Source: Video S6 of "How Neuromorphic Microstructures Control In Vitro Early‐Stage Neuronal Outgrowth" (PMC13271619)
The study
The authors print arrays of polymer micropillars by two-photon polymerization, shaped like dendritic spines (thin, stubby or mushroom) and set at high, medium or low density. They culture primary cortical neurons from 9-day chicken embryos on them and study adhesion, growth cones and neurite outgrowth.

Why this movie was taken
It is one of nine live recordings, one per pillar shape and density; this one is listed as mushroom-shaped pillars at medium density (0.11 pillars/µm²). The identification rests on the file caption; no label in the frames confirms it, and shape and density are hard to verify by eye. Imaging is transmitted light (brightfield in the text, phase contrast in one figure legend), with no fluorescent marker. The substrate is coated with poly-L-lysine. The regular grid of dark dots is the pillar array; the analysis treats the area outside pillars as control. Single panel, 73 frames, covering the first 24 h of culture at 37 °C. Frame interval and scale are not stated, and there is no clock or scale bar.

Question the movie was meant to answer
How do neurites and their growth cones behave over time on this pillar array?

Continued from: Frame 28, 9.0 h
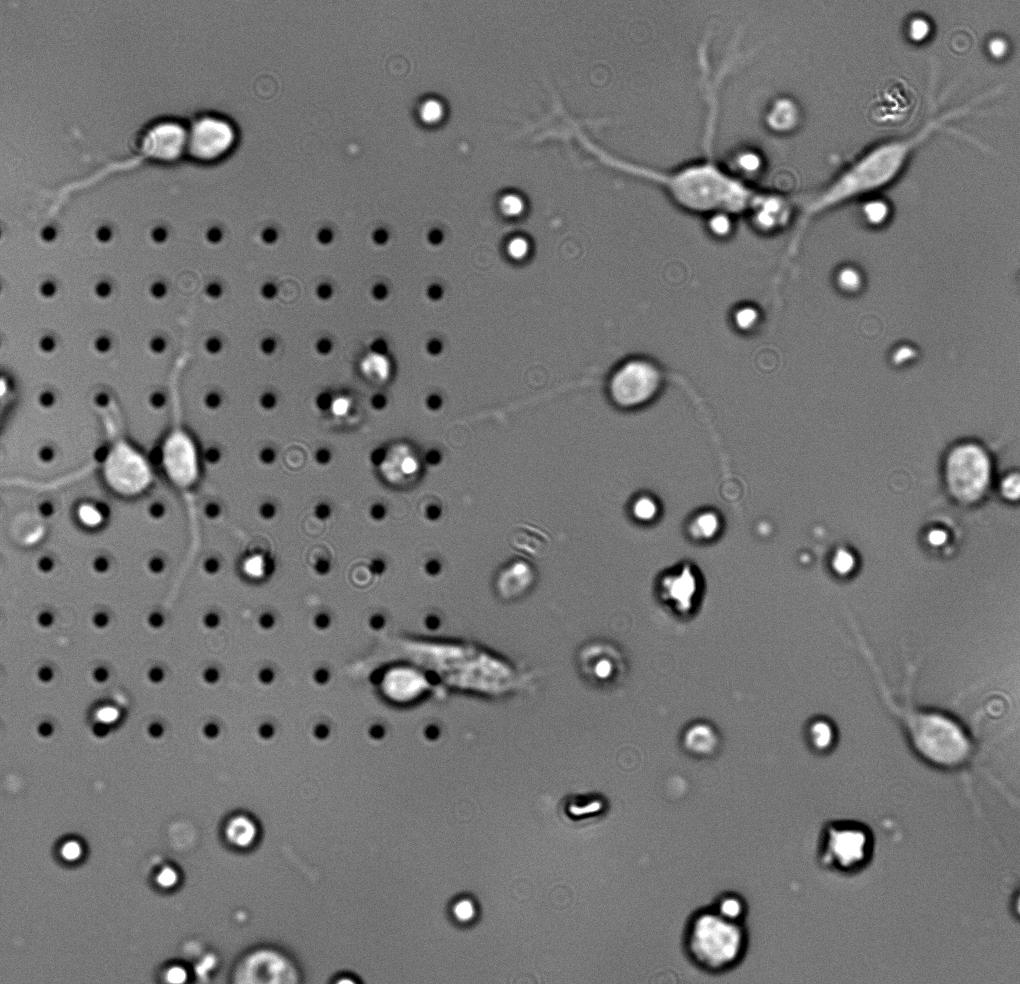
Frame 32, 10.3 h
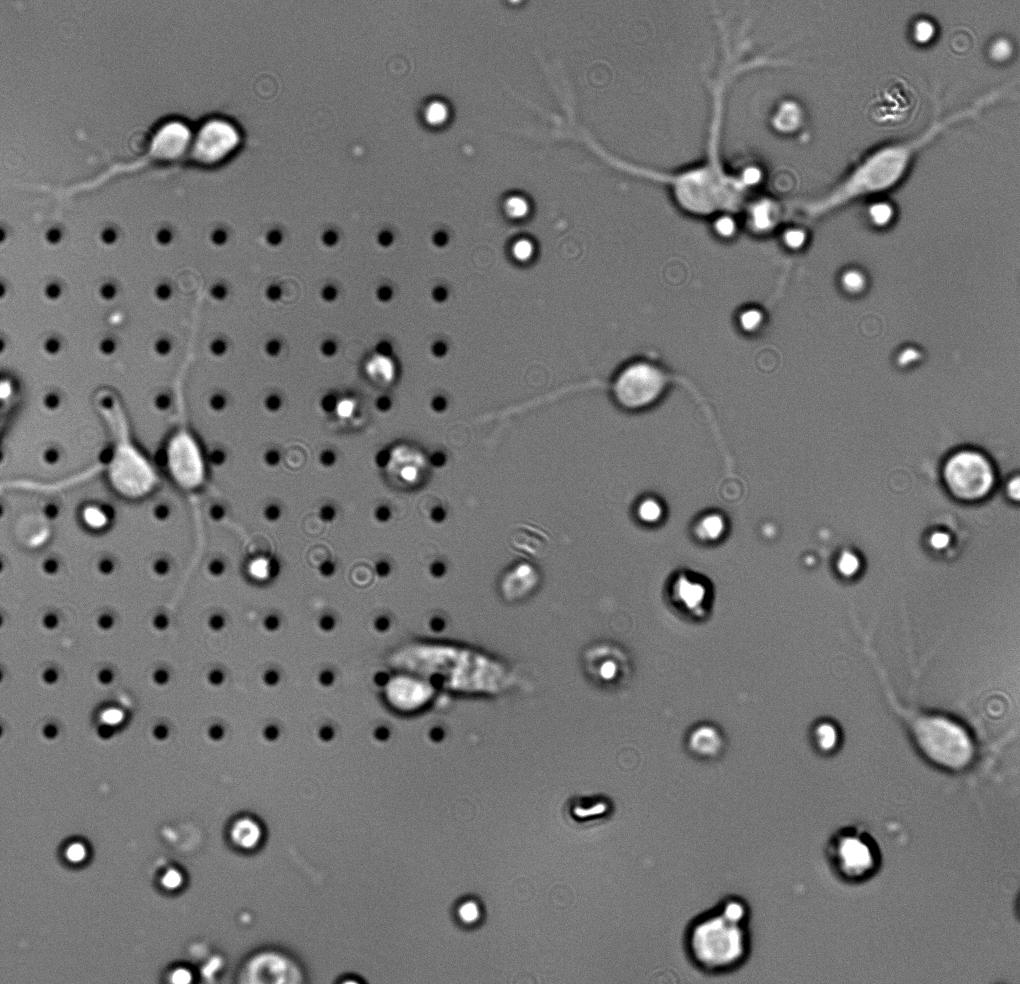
The left array neuron now gives the strongest sign so far of a process engaging a pillar. Its hooked process has become a thick tapered shaft whose rounded tip outlines the pillar like a cuff, and it has held there for hours. Membrane wrapping with actin-based adhesion is plausible, but the halo and sharper focus could mimic encirclement, and contact has not sent the process further. The neuron has invested more in its far-side neurite, now a thick shaft running between pillar rows off the field; the longer process is thus not the one cupping a pillar. The neighbour's upper neurite advanced slightly, and its side branch is visible again, weakening my retraction call.

Elsewhere growth is selective. The clustered left neuron thickened and lengthened its upper neurite into a crown of branches, probably as microtubules filled the shaft. The right neuron favoured its leading shaft, which reached the field's edge, while its trailing fan forked at 9.3 h and then thinned to a strand. The paired cell's neurite probed the array edge, then by 10.3 h extended outside it.

The large soma withdrew its blunt front by 10.3 h, and the oval neuron's process shortened near the array, so nearby pillars did not secure either.

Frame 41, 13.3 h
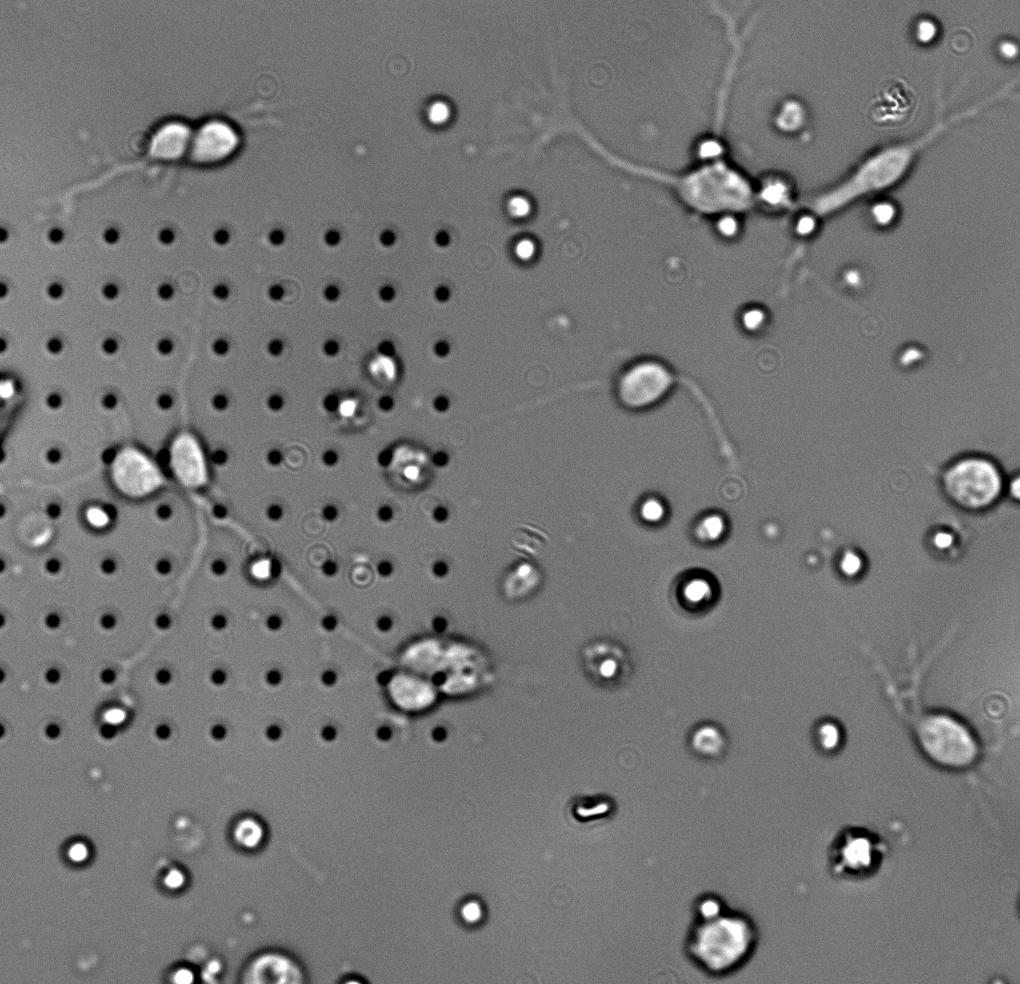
The two array neurons are going opposite ways. The left neuron has lost bulk from both its major processes together: the one that cupped a pillar and the thick far-side neurite began thinning at about 12.0 h, and both are faint strands by 13.3 h. Simultaneous thinning points to a change in the whole neuron, such as microtubule retreat or global contraction, more than to failed pillar adhesion. In cultured mouse cortical neurons, somatic actin waves retract neurites before one regrows, though on a faster, ~25 min cycle (PMC13538037).

Its neighbour sent its diagonal branch past the bright cell again from about 12.0 h. At 13.0 h the tip turned along a column at a pillar; by 13.3 h a diagonal arm had reached the large soma's cluster, about three spacings beyond the bright cell. That is the best guidance candidate so far, though attraction to cells or chance could give the same path. Its lower neurite also lengthened, while its upper one became fainter.

The oval neuron's process passed between two edge pillars at 11.7 h, then withdrew.

The large soma drew in its rear and became compact with dark spots, seen since 6 h; one is a pillar beneath it, so stress is uncertain. On flat substrate, the paired right-hand cell sprouted fine processes and the isolated neuron's upper process shortened and branched. A large neurite-free cell blebbed from 10.7 h, then smoothed.

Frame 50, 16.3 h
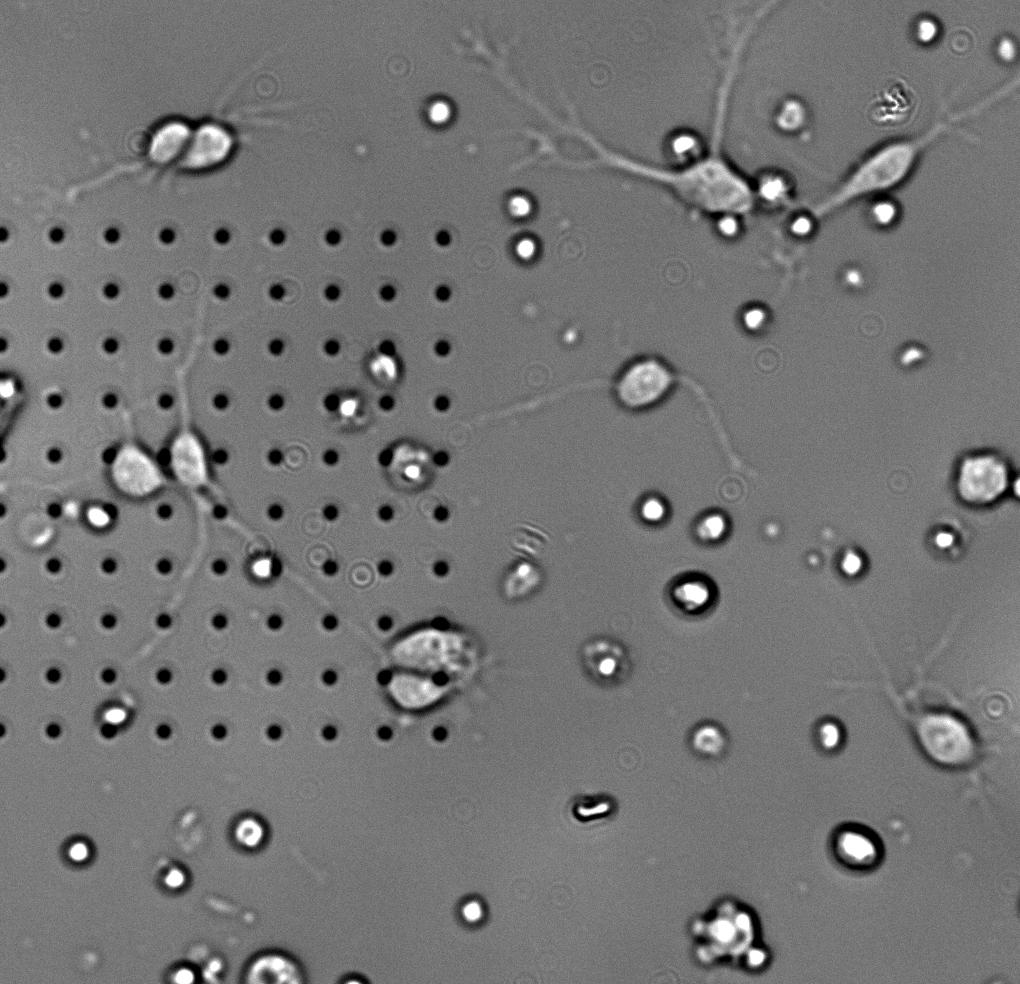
The neurons are now keeping their main shafts while still remodelling the tips, and flat substrate again shows the largest change. The clustered left neuron advanced its main neurite by 15.3 h, and by 16.0 h a fine side filament on the shaft had become a second, shorter arm; by 16.3 h the fork lay nearer the soma. Microtubules entering a side filopodium would explain such a collateral, though a bright body sat on the shaft there at 15.7 h. The soma became flatter and more angular, consistent with spreading under tension. The right neuron's trailing fan splayed at 16.0 h and then shortened.

On the array, the left neuron's pillar-side stub regrew and by 15.0 h sent a thin arm to the next pillar, beside the neighbour's upper neurite, where it persists. The neighbour's diagonal branch was thick onto the large soma's cluster until 14.0 h, nearly vanished at 14.3–14.7 h, and returned by 15.3 h along the same line. Thinning and refilling of one retained route fits a fine strand held by cell contact, pillars or both. Its upper neurite branched near its base by 15.7 h.

The oval neuron's process reached just between the edge pillars at 16.0 h and drew back. The large soma's rear edge turned knobbly and lost fine outer processes, so stress remains possible. One neurite-free cell became many-lobed, possibly dying, while another smoothed over.

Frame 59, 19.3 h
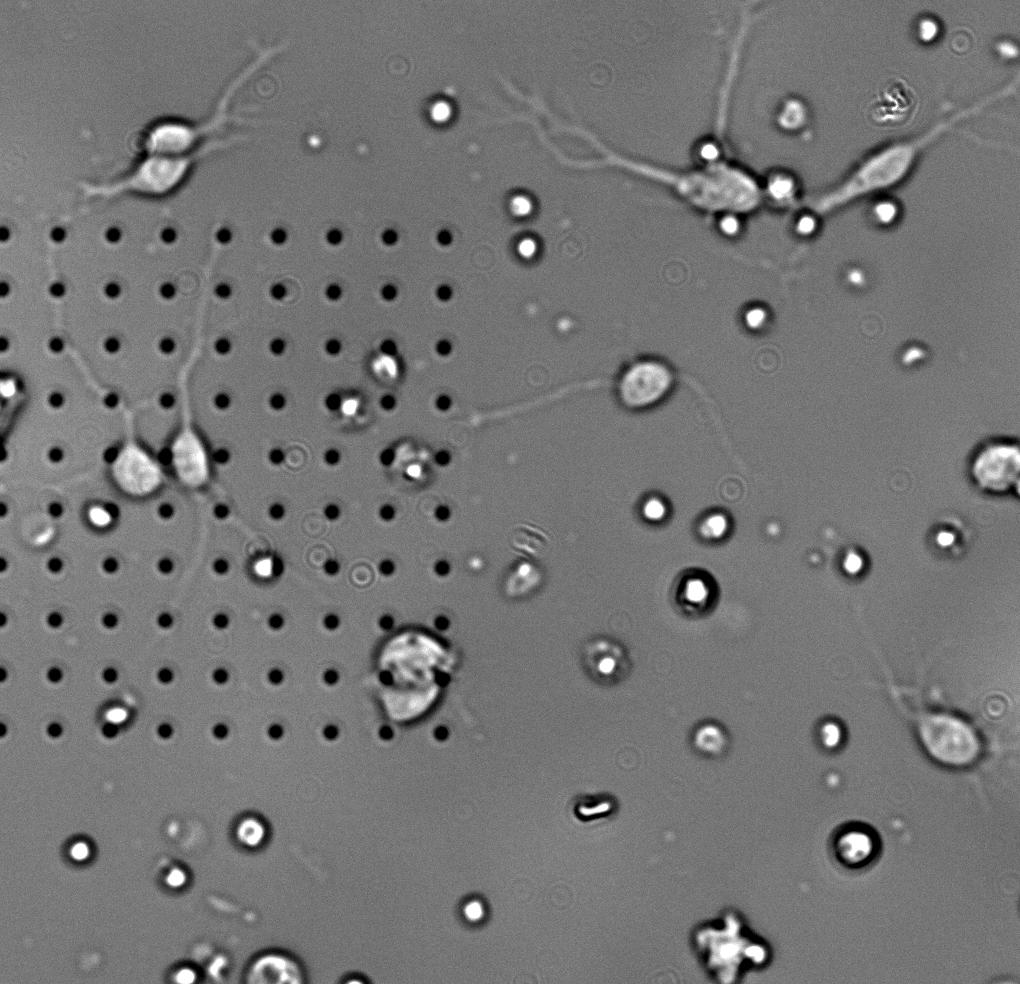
The left array neuron has launched a new dominant neurite along the lattice, the strongest guidance candidate yet. Its short upper stub began reaching across the lattice at 17.7 h. By 18.0 h it ran from one pillar diagonally to the next and turned there along the row; by 18.3–18.7 h it had climbed two rows instead and veered off diagonally; by 19.0 h it followed the pillar column to the top row. The segments turn at pillars, and rejected branches also leave from pillars, which suggests repeated adhesion with microtubules filling in behind, though contact itself is not resolved. In mouse hippocampal neurons, axons also extend preferentially along micropillars (PMC3681759). The side arm to the neighbouring pillar remains. At the array's top it nears or meets the paired cells' neurite.

The neighbour also favoured its upper neurite, which now reaches a top-row pillar. Its diagonal branch lost the large soma's cluster between 16.7 and 17.0 h, so that link was temporary. The cluster is more compact, with coarse internal structure, reviving possible stress.

On flat substrate, the paired somata swung from side by side to stacked after 18.7 h as their outer neurite lengthened, probably under neurite traction. The oval neuron's array-facing process slipped between edge pillars at 19.0 h, then drew back and thickened by 19.3 h.

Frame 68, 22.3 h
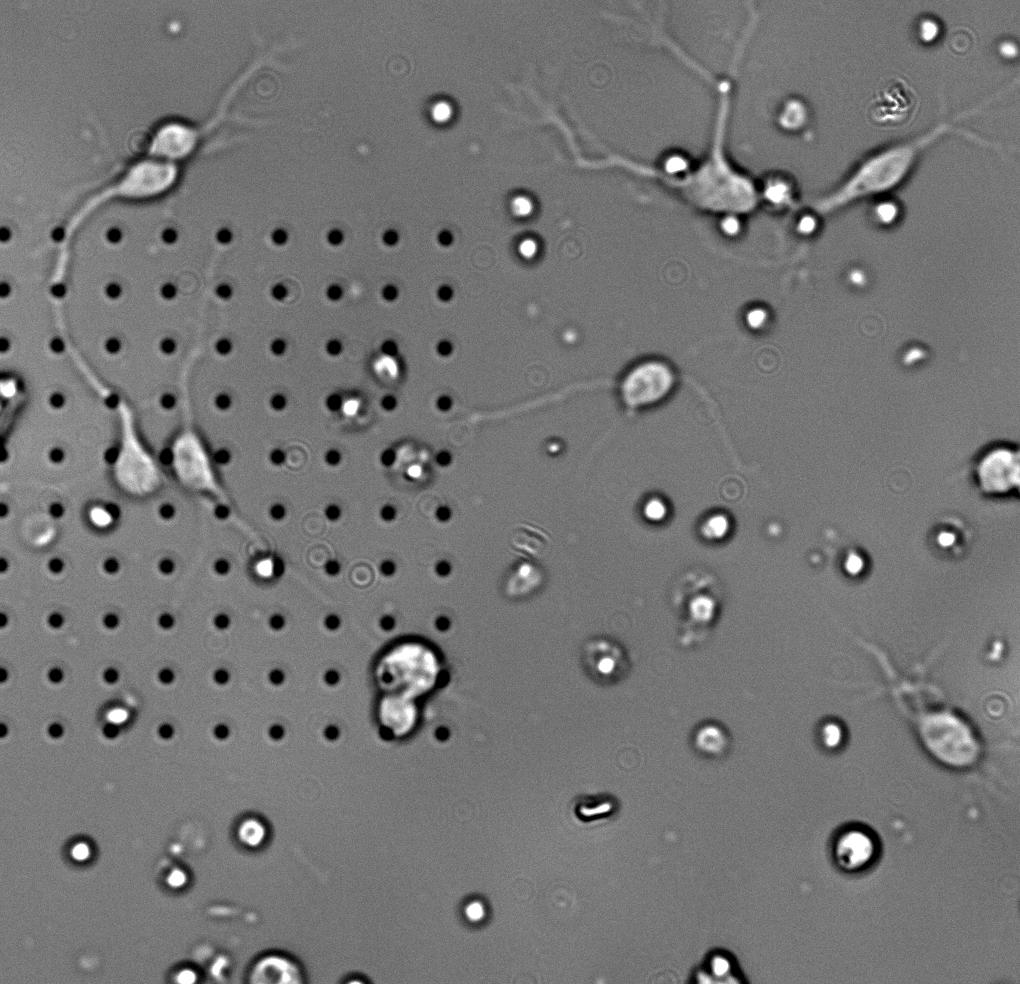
The left array neuron and the lower paired cell now appear joined by one pillar-following cable, probably because their neurites met and fasciculated. The paired cell's process reached the top-row pillar by 20.0 h. The shared strand brightened at 20.3 h, faded at 21.0–21.3 h, and by 22.0 h had become a thick, continuous shaft as the paired cell's blunt end pushed down to the second-row pillar. Both somata taper into it, which fits tension and microtubule filling, yet the cable still bends at pillars instead of straightening between the cells. That strengthens the case for anchorage there, although surface adhesion could also hold the curve, and ownership of the overlap is unresolved.

The neighbour thickened its diagonal branch to the bright cell while its upper neurite became fainter, and at 21.0–21.3 h that branch again stretched to the large soma's cluster along its old route. On flat substrate, the clustered left neuron broadened its upper shaft's base and forked it, again showing that consolidation needs no pillars. The oval neuron's process crossed between edge pillars at 19.7 h, withdrew, and now ends just outside them, while it grows another from its underside.

The large soma's cluster rounded into two lobes. A neurite-free cell nearby collapsed into a ragged envelope between 22.0 and 22.3 h, probably dying.

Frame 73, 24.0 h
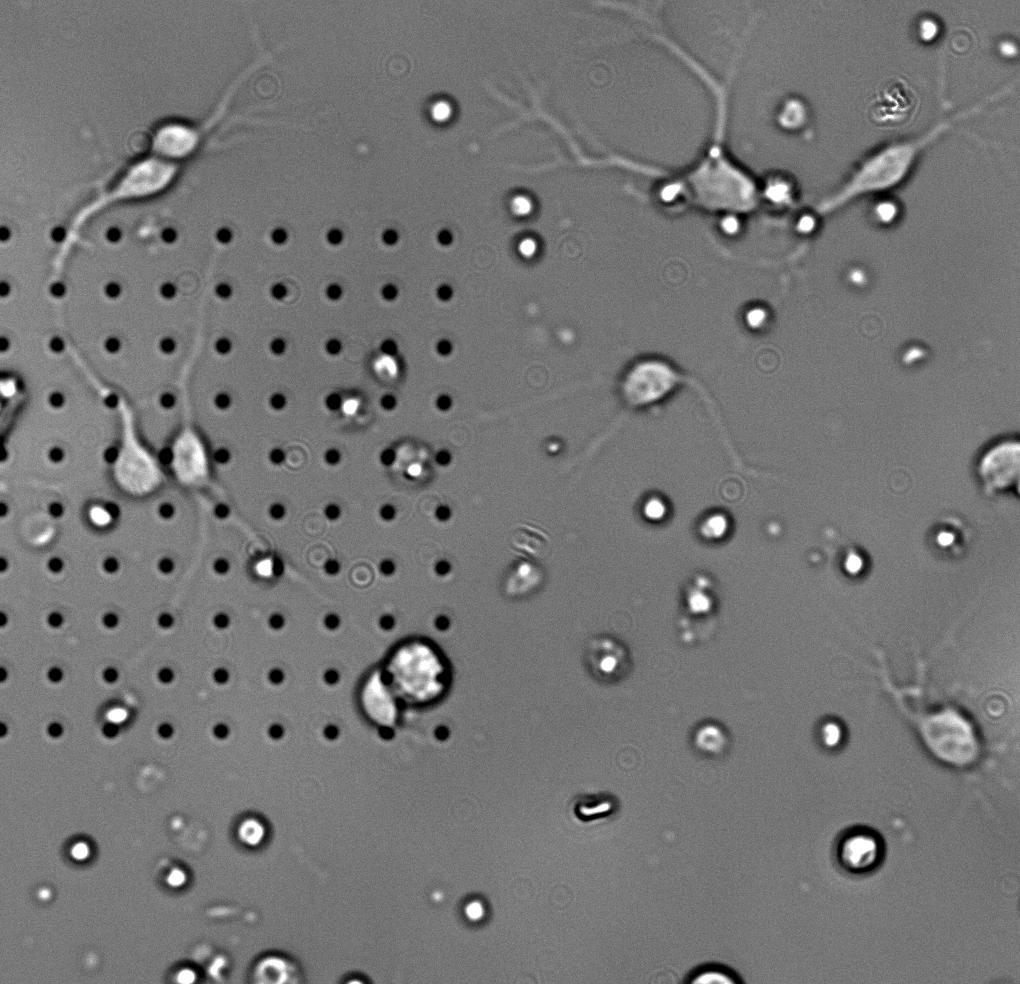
The neurons end the day still redistributing material among processes, and the pillar-following cable shows that consolidation is reversible. By 23.3 h the paired cell's thick end had pulled back from the second-row pillar, leaving only a thin middle, and by 24.0 h it has splayed beside the top-row pillar; the left neuron's shaft keeps its route and bends. Neither soma sprang back, so the overlapping neurites probably separated or drained while each stayed adherent; my thick cable was therefore not a settled state. The neighbour has modestly strengthened its lower process, keeping its upper and diagonal ones.

The oval neuron's array-facing process faded while it lengthened another away from the pillars, so repeatedly reaching the array edge did not favour that neurite. On flat substrate, the clustered left neuron kept both shafts and broadened its left neurite's branching, again without pillars.

The large soma's cluster now resolves into a granular, rounded cell and a wedge-shaped neighbour, suggesting stress without proving death. Overall, pillars probably guide some neurites here, but neither ensure capture nor prevent retraction.

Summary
Embryonic chick cortical neurons rebuild polarity by a local contest: actin-rich growth cones probe, contractility pulls back, and adhesion with microtubule entry probably lets some processes persist. Neurons had attached by 0 h and sprouted several neurites by 0.3 h, then repeatedly withdrew and replaced them. From about 4 h they favoured fewer, longer shafts. On flat substrate, the left clustered neuron shortened its main neurite at 5.0 h, regrew it by 5.3 h, and carried two large, branched arbors by 10.3 h, which it kept to 24 h. On the array, the left neuron held one process cupped at a pillar and a longer far-side neurite between rows; both thinned together from 12.0 h to faint strands by 13.3 h. A new neurite from the pillar-side stub then followed pillars by 19.0 h and joined the paired cell's process in a thick cable by 22.0 h. That cable had parted or thinned from 23.3 h. No neuron proved to have a committed axon, and many neurite-free cells blebbed or apparently died.

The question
The movie answers partly. Growth cones near pillars paused, bent, passed by or withdrew. The 10.3 h frame shows the best apparent engagement, which ended by 13.3 h. The 18.0–24 h frames show the best guidance, a neurite turning at successive pillars and keeping its bends. In the paper's high-density mushroom movie a neurite also runs straight along one pillar row before withdrawing, so pillar-following is not unique to this cell. Against strong capture, the large soma beside the array lost edge-pillar processes by 1.7 and 4.3 h, and the oval neuron's process slipped between edge pillars at 11.7, 16.0, 19.0 and 19.7 h and withdrew each time. Flat-substrate neurons grew the largest arbors, so pillars are not required. Only two array neurons extend clear neurites, and contact is not resolved. Pillar spacing is about 1.1 soma lengths here, against roughly 0.5 and 2.7 in the high- and low-density mushroom movies, so the medium rank is supported, but the ~3 µm implied by the listed density fits poorly. One movie cannot show a density effect.

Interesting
1. Neurites reuse routes. The cable kept its bends as its middle thinned (22.3–24 h), and the neighbour's diagonal branch reached the same cell cluster at 13.3, 15.3 and 21.0 h along one line. Residual strands held at pillars may preserve a path while cytoplasm shifts. Moderate confidence in the routes, low in the anchoring. Image adhesion proteins and membrane, and cut the cable by laser: anchored bends should survive.

2. The left neuron's two major processes thinned together (12.0–13.3 h) although only one cupped a pillar. A whole-cell program may override local contact; in mouse cortical neurons, somatic actin waves retract neurites about 2.6 times per hour (PMC13538037), which 20 min frames undersample. High confidence in the timing, low in the cause. Image F-actin and microtubules every minute.

3. The large soma and edge cell drew together at 5.3 h; the soma then stretched along that cell (6.7–10.3 h) and became rounded and granular (24 h). It could be a stressed neuron or a non-neuronal cell whose cell-cell attraction outweighs pillar cues. High confidence in the sequence, low in identity. Stain for βIII-tubulin and glial markers, with a live death dye.

4. Some neurite-free cells blebbed and then smoothed over (7.0–13.3 h), so shape alone may miscount dying cells. Fairly confident in the reversibility, unsure of the cause. Combine a caspase reporter with myosin inhibition.

